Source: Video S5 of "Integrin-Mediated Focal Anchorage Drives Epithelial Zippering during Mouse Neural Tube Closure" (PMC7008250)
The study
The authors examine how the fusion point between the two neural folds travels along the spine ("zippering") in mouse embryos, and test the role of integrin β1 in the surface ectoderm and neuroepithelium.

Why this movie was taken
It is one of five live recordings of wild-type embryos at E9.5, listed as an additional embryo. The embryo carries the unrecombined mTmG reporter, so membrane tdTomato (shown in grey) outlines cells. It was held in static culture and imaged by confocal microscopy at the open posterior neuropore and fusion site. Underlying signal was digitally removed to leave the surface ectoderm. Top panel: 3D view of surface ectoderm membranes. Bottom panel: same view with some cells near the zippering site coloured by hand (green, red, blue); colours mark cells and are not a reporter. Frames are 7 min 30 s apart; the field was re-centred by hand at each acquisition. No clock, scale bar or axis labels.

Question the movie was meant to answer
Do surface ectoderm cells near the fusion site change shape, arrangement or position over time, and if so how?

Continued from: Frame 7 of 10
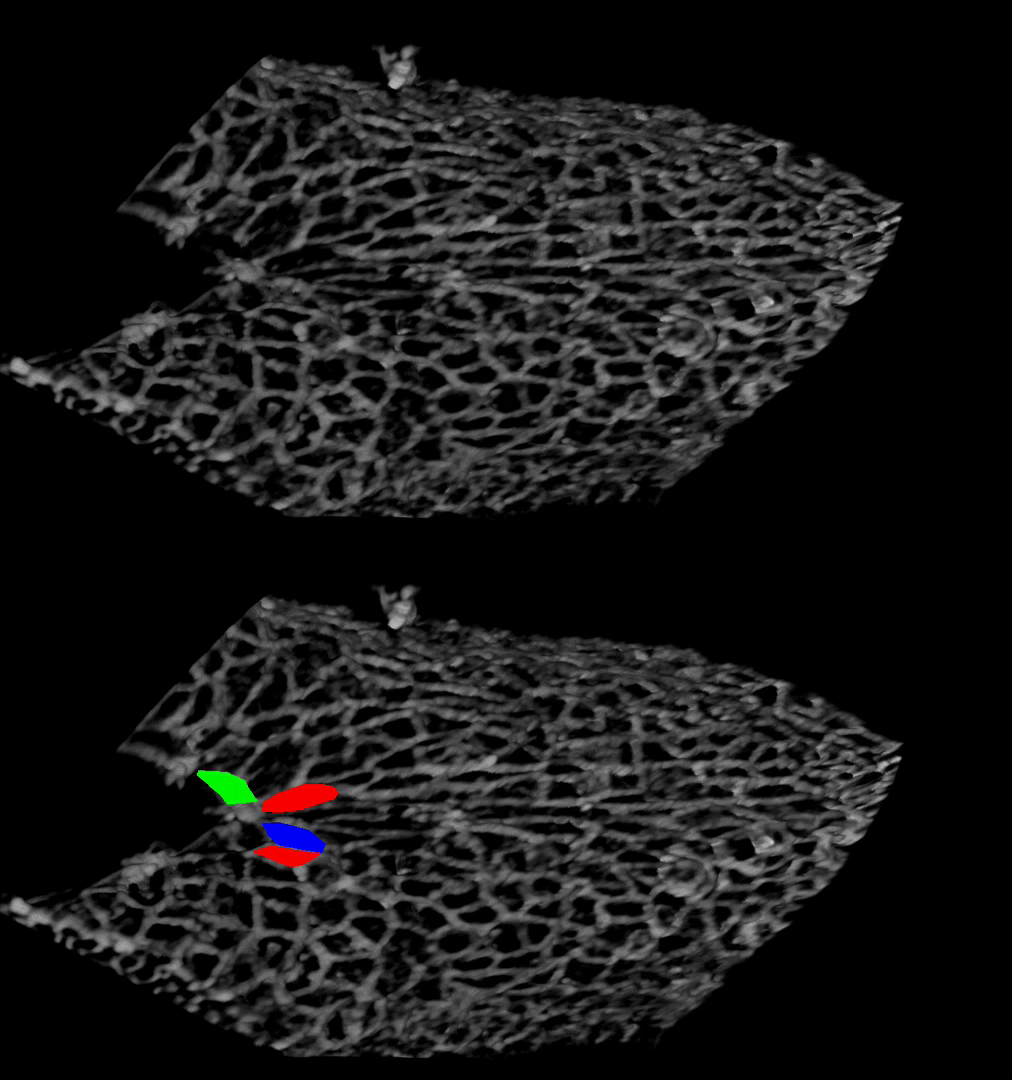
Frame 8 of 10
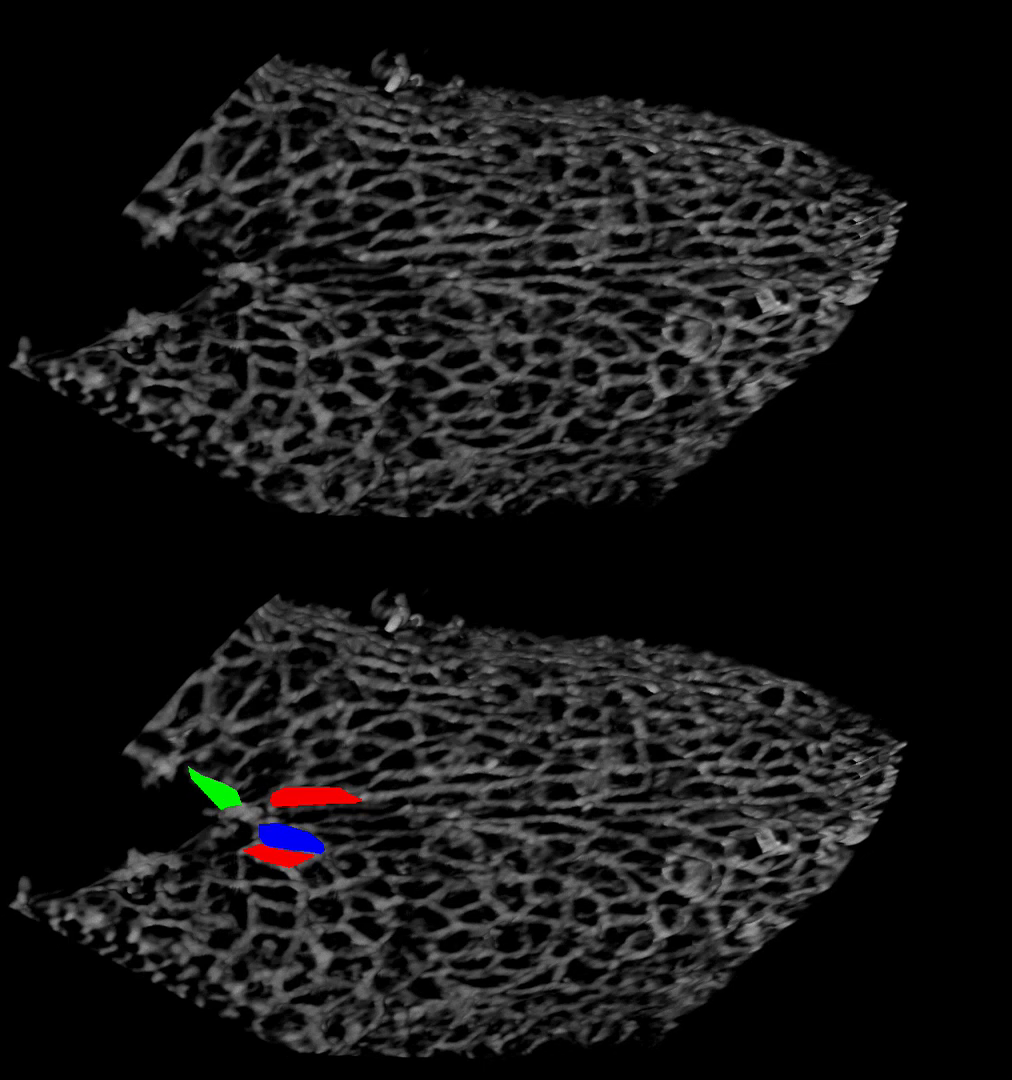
The rim cell and its elongated neighbour separate at the zippering point, the clearest change in arrangement so far. The rim cell keeps its broad end against the membrane knot but sits slightly further along the fold rim and tapers again at its far end. Its neighbour elongates and straightens into the rostrocaudal axis, while its near end draws back from the apex. The corner where they almost met last time is now a gap about a third as long as the neighbour, partly occupied by unmarked membrane.

This fits loss of their shared contact, perhaps with another cell edge or the knot coming between them, and weakens the idea of fixed neighbours. Exchange of cell partners at the midline is a proposed step in zipper advance [PMC13754217], but a full exchange is not resolved here, and redrawn outlines could exaggerate the gap. The middle and lateral cells stay joined, although the middle cell's apex-facing end becomes blunter.

The knot persists, and a short projection is still present on it. In other wild-type embryos most filopodia last no more than about 2 minutes, whereas lamellipodia are stable [PMC13754217]. If this is the same protrusion, it is therefore more likely a ruffle or lamellipodium than a single filopodium. The fusion point still shows no measurable advance.

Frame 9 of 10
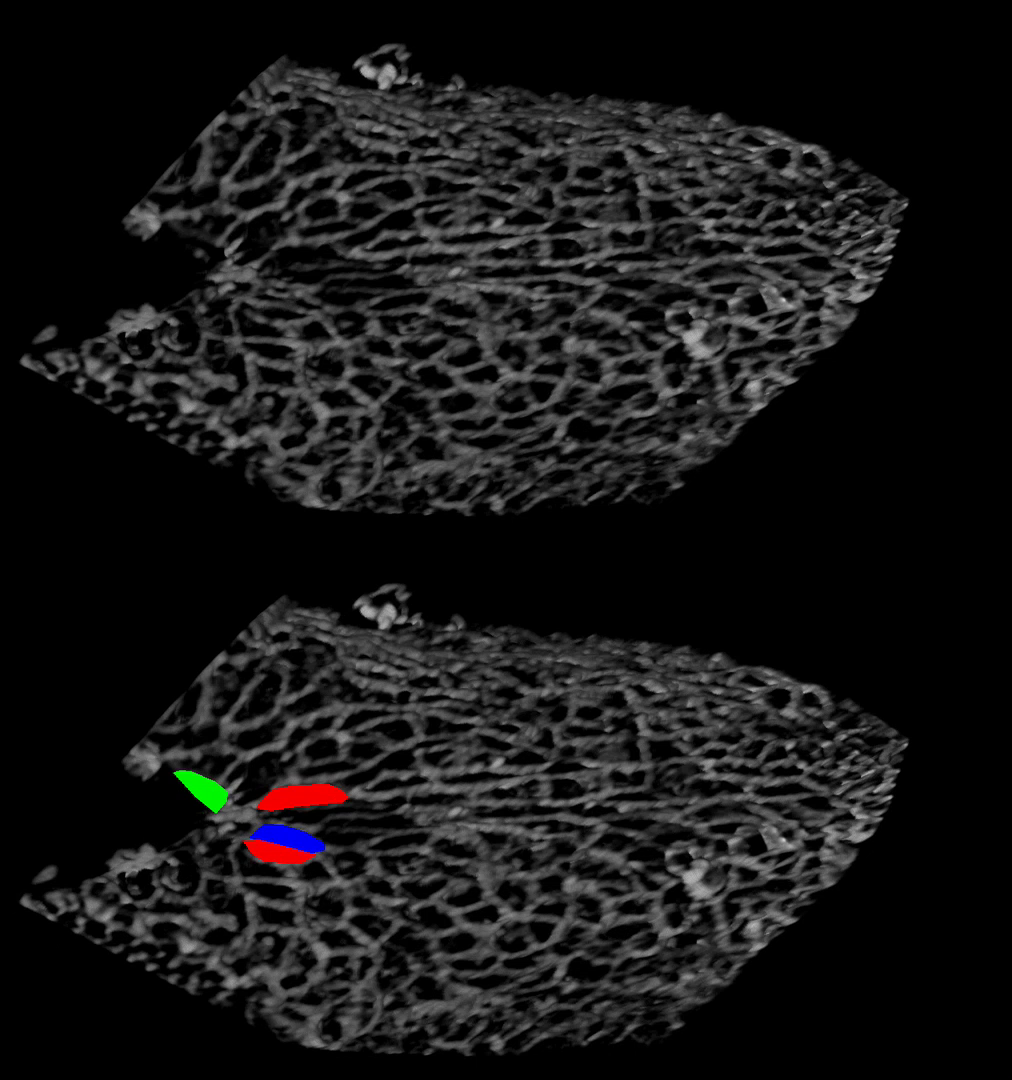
The rim cell and its elongated neighbour stay apart for a second time point, with dense apical membrane across the gap, so the loss of contact suggested last interval is less likely to be an outlining slip. The neighbour tapers back toward the membrane knot and nearly meets it, so its withdrawal from the apex was not sustained. Both cells probably still connect to the same focus through intervening membrane or cells.

These two cells shift slightly caudally relative to the lateral cell on the other side, while the middle cell lengthens at its apex-facing end. Re-centring alone cannot shift cells relative to one another. Slight shear between the folds or caudal pull at the apex could, but so could tilt.

The knot persists, while its thin projection is no longer distinct. Larger round membrane profiles appear on the fold rim beyond the lateral cell, perhaps blebs, rounded cells or retained underlying signal. Fusion-point advance remains unproven.

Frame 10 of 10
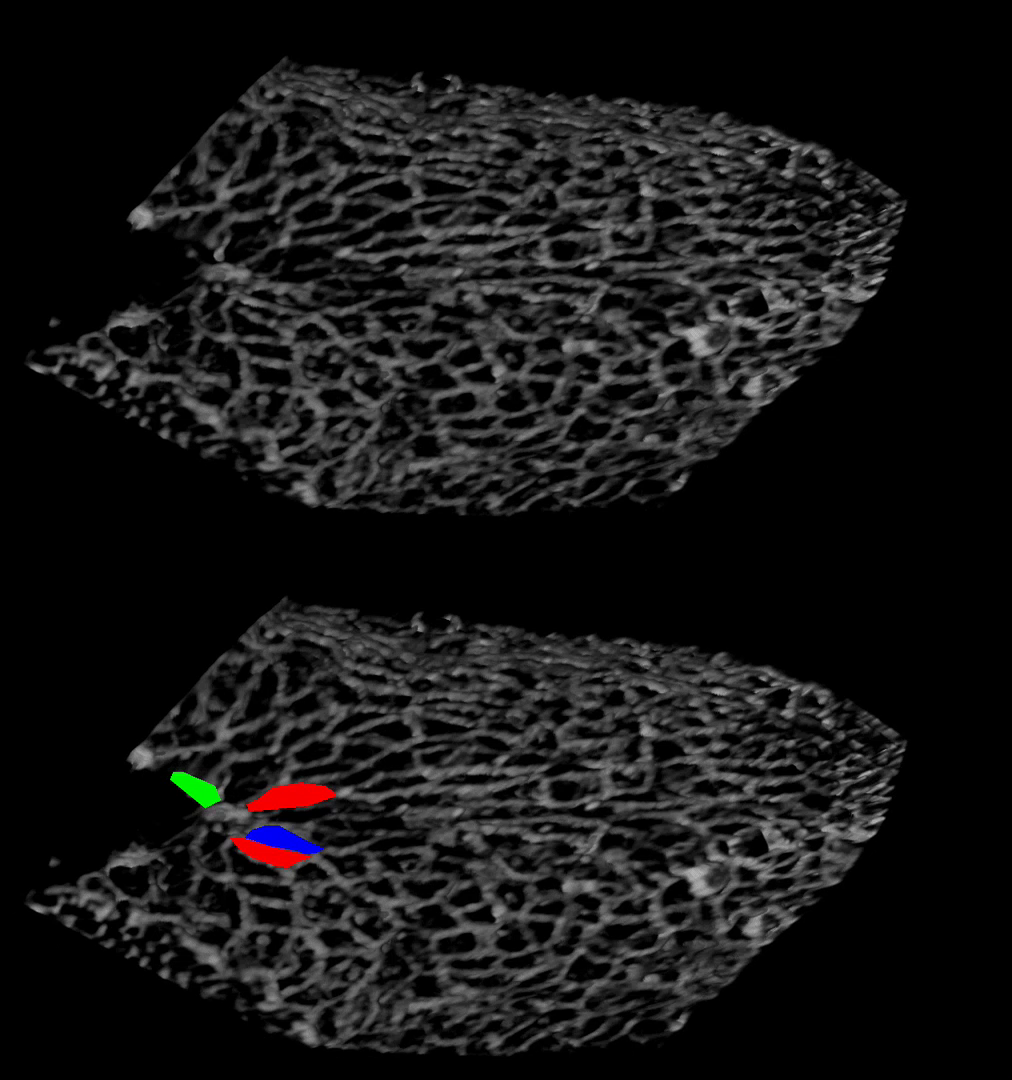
The surface ectoderm still converges on the zippering point, and the rim cell and its elongated neighbour stay separated for a third time point, so their loss of contact looks sustained. Both still point at the same dense membrane knot: the rim cell keeps its broad end there, and the neighbour narrows to a thin tip beside it. On the other side, the lateral cell extends a sharper tip toward the apex, and the middle cell tapers at its rostral end.

The marked cells on both sides move caudally by similar amounts this time, so the offset that opened between the two sides over the last interval neither grows nor reverses. The round profiles on the opposite rim have thinned, leaving a fine, straight edge into the knot, perhaps a taut rim.

Over about 67 minutes the closed ectoderm narrows mediolaterally by roughly a fifth and lengthens rostrocaudally by about a tenth, and the neuropore just caudal to the apex narrows to roughly half its starting width. This would suit folds drawing together, though viewing tilt and surface extraction could contribute. Individual shapes and one contact change while the convergent fan persists, as expected of cells anchored to a shared focus, possibly through integrin, though adhesion is not labelled. The rim cell never joins the closed midline. The knot ends only a fraction of a cell length further caudal relative to the marked cells on the closed side, too little to establish an advance of the fusion point.

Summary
The surface ectoderm joins the two neural folds at the zippering point, where cells from both sides converge in a half-rosette. In other work, rim actomyosin, protrusions and integrin-based adhesion contribute to this closure [PMC13754217]; none is labelled here.

At 0 min one marked cell lines the open rim and the other three fan out from the apex. Until about 45 min the order of the cells holds while they lengthen, shorten and broaden, mostly without a shared trend. At 52.5 min the rim cell and its elongated neighbour separate, and they remain apart at 67.5 min with dense apical membrane between them. The middle and lateral cells stay joined throughout.

Net changes over the hour are larger than those of most single intervals. The closed ectoderm narrows mediolaterally by about a fifth, most of it in the first 22.5 min, and lengthens rostrocaudally by about a tenth. The neuropore just caudal to the apex narrows to roughly half its starting width. The lateral cell goes from blocky to rostrocaudally elongated, and the rim cell's outlined area more than halves. The fan persists, so its cells are probably held to a shared focus while their junctions remodel. Substantial zippering is not demonstrated.

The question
The movie answers this partly. Cells near the fusion site do change shape: the lateral cell's length-to-width ratio rises from about 1.5 to 4 (frames 1, 3, 8, 10), more than the strain of the surrounding tissue predicts, while the rim cell becomes smaller in outline and its free border shortens by about 40%, mostly by frame 7 (frames 1, 4, 5, 7, 10). The overall arrangement is largely stable, with convergence on the apex kept from frame 1 to frame 10, but one contact is apparently lost (frames 6 and 8, sustained in 10). The rim cell ends further caudal relative to the other marked cells, a relative shift that re-centring cannot produce, although tilt could. Fusion-point advance is not established: relative to the closed-side marked cells, the apical knot ends only a fraction of a cell length further caudal, and there is no scale. Four hand-outlined cells in one embryo cannot establish a general rule.

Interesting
The rim cell's outlined area falls by a little over half between frames 1 and 10, and its free border shortens most sharply between frames 4 and 5. Rim cells are known to constrict their leading-edge borders near the zippering point [PMC13754217], so this may be that process seen live; rolling under the fold edge is the main alternative. Confidence is low to moderate, since tilt and outlining matter. Measuring true surface area in three dimensions, with a myosin reporter, would separate these options.

The whole ectoderm narrows mediolaterally, fastest at the start. Two other wild-type recordings from this study also narrow by about a quarter to a third, mainly in their early intervals, and then change little. Fold convergence, relaxation after mounting in static culture or a changing view could each explain this. I am fairly confident of the change in the images but not of its cause. Unprocessed volumes with fixed landmarks would tell. Elongation of midline ectoderm is not explained by anisotropic tension in other work [PMC10618430], so cell shape should not be read as a force map.

The dense membrane knot persists at the apex and looks more drawn out along the midline in frames 8 and 10, between the separated cells. It could be a focus of overlapping protrusions or new contact spreading caudally. I am fairly sure it persists but unsure what it is. Mosaic membrane labelling with F-actin and integrin β1 imaging could show which cells build it, and laser ablation could test whether it bears tension.

Membrane loops appear beside the apex in frame 3 and are gone by the next frame. They may be blebs or ruffles, but loose cells or extraction remnants are equally plausible. Imaging every few seconds in unprocessed volumes, with a death marker, would distinguish them.

